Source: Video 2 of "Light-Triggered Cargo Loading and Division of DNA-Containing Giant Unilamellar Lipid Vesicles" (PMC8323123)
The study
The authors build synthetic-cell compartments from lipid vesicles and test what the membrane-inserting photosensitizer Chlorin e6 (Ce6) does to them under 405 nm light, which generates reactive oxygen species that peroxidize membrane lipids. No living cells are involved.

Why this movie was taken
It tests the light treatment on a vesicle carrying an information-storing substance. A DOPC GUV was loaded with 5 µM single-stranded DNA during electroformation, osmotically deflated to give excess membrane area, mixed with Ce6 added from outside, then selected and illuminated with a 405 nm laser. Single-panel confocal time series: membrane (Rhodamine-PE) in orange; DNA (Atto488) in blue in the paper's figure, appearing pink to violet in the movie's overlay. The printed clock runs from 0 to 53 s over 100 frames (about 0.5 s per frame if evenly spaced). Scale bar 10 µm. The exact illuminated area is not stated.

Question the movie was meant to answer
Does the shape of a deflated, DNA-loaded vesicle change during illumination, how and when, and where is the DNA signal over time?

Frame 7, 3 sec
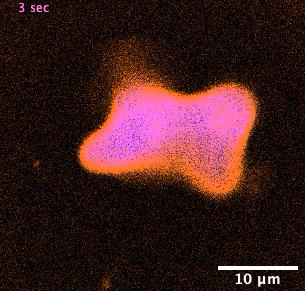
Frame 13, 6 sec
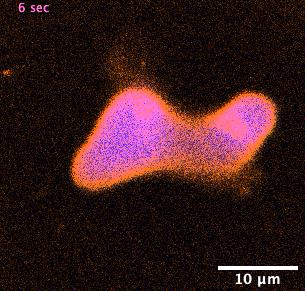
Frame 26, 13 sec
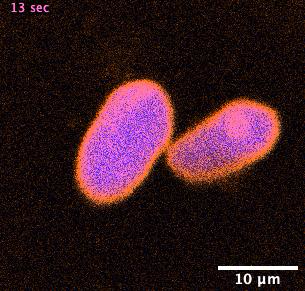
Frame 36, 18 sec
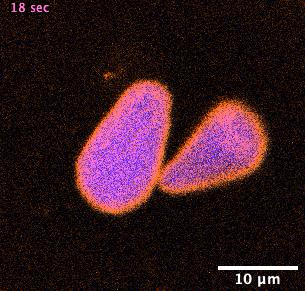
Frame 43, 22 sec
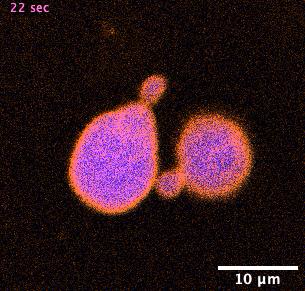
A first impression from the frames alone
Reshaping runs as a cascade to ever smaller structures, as if preferred outward curvature keeps rising. Seen: starfish arms (3 s), two large lobes with a closed or nearly closed neck (9 to 13 s), roughly 3 µm buds on both bodies (21 to 22 s), a bead of about 1 µm (27 s), then thin threads (from 29 s). Known: an ideal closed neck needs a spontaneous curvature of about half the sum of 1/R on its two sides. Inference: with R of about 5.7 and 4.9 µm the first neck needs about 0.19 per µm, while a 1.5 µm radius bud on either body needs about 0.42 to 0.44 per µm. The order would then record a preferred curvature that more than doubles in about 12 s, with tubules higher still. The similar bud size on two bodies of different size fits a shared membrane property. Alternatives are plain area gain, or tubules that existed before light.

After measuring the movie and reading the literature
Dividing vesicle sheds leftover membrane as small buds
In the one vesicle filmed, two buds of about 3 µm formed after it pinched into two lobes, and their sizes are close to what the leftover membrane allows, so the movie does not show that the membrane's preferred curvature kept rising.

What cannot be tested comes first. The claim of steadily rising curvature needs a light-off or dose experiment, z-stacks and more vesicles followed past neck closure. The paper's files contain none. Everything below concerns one vesicle with one main neck and two buds.

The sequence is real in outline. The deflated vesicle becomes star-shaped at 3-4 s, its bridge shrinks to about 1 µm or less at 9-10 s, and two buds pinch off at 21-22 s, one on top of the left body and one at the old bridge. A bead follows at 27 s, then threads. Bud radii are 1.55-1.70 µm when formed and about 1.5-1.65 µm at the end.

It is not a clean run from large to small. Arm tips at 3-6 s already had radii of about 1.6-2.2 µm, and the left arm blunted to 2.3-3.5 µm before budding.

The neck rule is a threshold: a closed neck is stable whenever spontaneous curvature equals or exceeds half the summed inverse radii (PMC7021675). The first neck shows at least 0.19 per µm, the buds at least about 0.41. One early rise above 0.42 fits everything, and so does a continuing rise.

Bud size has a simpler account. A body that becomes a sphere plus one bud at fixed area and volume has no choice of bud radius. A contour method that passed synthetic and late-sphere checks predicts 1.40-1.86 µm on the left and 1.31-1.60 µm on the right; both buds, 2 of 2, are close to this. Three results go against it. Just before budding the left prediction exceeds the observed bud; the left body stayed pear-shaped after budding; and the smaller body bears the equal or larger bud. Apparent reduced volume also fell after the neck, from about 0.93 to 0.90 on the left, which could be about 2% area gain under light or merely rotation. Geometry is therefore a good but incomplete account.

Controls weaken the stronger claim. The one deflated vesicle without Ce6 has small buds before light, and Fig. 3D reports buds from deflation alone. The Ce6 division clip stops about 2 s after neck closure. Out-of-focus membrane from the first frames means threads may be older than they look.

The paper proposes the curvature increase and prints this sequence in Fig. 4A without mentioning or measuring the arms and buds. Light-triggered budding near 0.4 per µm is published for a photoswitch (PMC6096984). Seen: order and sizes. Inferred: everything about curvature.

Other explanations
R1. Preferred curvature keeps rising and doubles between first neck and buds (first reader). For: the lower bound does rise from 0.19 to 0.41 per µm; light continues; bud radii are similar on unequal bodies; the bud-size ranking goes against pure geometry. Against: inequality, not equality; tip curvature is not monotonic; buds do not shrink or divide over about 30 s more light; 1 of 1 Ce6-free deflated control already has small buds. About 25%.
R2. Area gain under light at fixed positive curvature. For: apparent reduced volume falls after the neck, left 0.93 to 0.90, equal to about 2% area (inference); F-azo work measured 4-5% gain. Against: such a change could be rotation or loss of axial symmetry. About 30%, compatible with the best explanation.
R3. Buds or tubules already present, moved into focus. For: out-of-focus membrane at the start, strands in the Ce6-free control. Against: 2 of 2 large buds are watched pinching off at frames 37-42. Under 5% for buds, about 40% for threads.
R4. Instability of the stretched bridge. For: lower bud and bead lie on the old bridge. Against: the top bud does not. About 15%, partial.
R5. Focus or bleaching artefact. Under 5% for lobes and buds; real for thread timing.
R2 and R4 can coexist with the main account, so probabilities overlap.

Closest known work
NEAREST: PMC6096984 (passages opened). Light on an azobenzene switch turns 10-20 µm vesicles from prolate to budded in 4-15 s, sometimes with two buds; curvature from a neck condition, local value about 1/(2.5 µm), area gain 4-5%. Same: light, time scale, micron buds, bud size against reduced volume. Differs: reversible switch, no oxidation, no division followed by second buds. LEFT AS NEW: only the documented order arms, neck, second buds, threads in one photo-oxidised vesicle.
PMC7021675 (passages opened): protein-driven division; a closed neck is stable if m >= neck curvature. Source of the inequality used here; no light, no cascade.
PMC11481189 (passages opened): asymmetric photo-oxidation gives curvature with buds and tubule-like structures before rupture; ends in explosion.
PMC9224789 (review, passages opened): summarises the source paper; no cascade in what was read.
PMC10784401 (opening only): multisphere theory.

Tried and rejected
First volume/area estimate from pixel widths was replaced: it read below 1 on late bodies with buds attached and roughness biased area. The contour method passed synthetic and late-sphere checks. A total leftover-area figure of 40-90 µm² from the first method is dropped. Bridge width after frame 22 fails. Residual-area bud sizes were clipped, replaced by disc fits. Contour-tip radii on late known buds read 1.0-1.4 µm against 1.5 by disc fit, so tip radii carry about 0.3 µm error. Control-bud segmentation merges bud and stalk. Thread width not measured. Five searches for such a cascade found none.

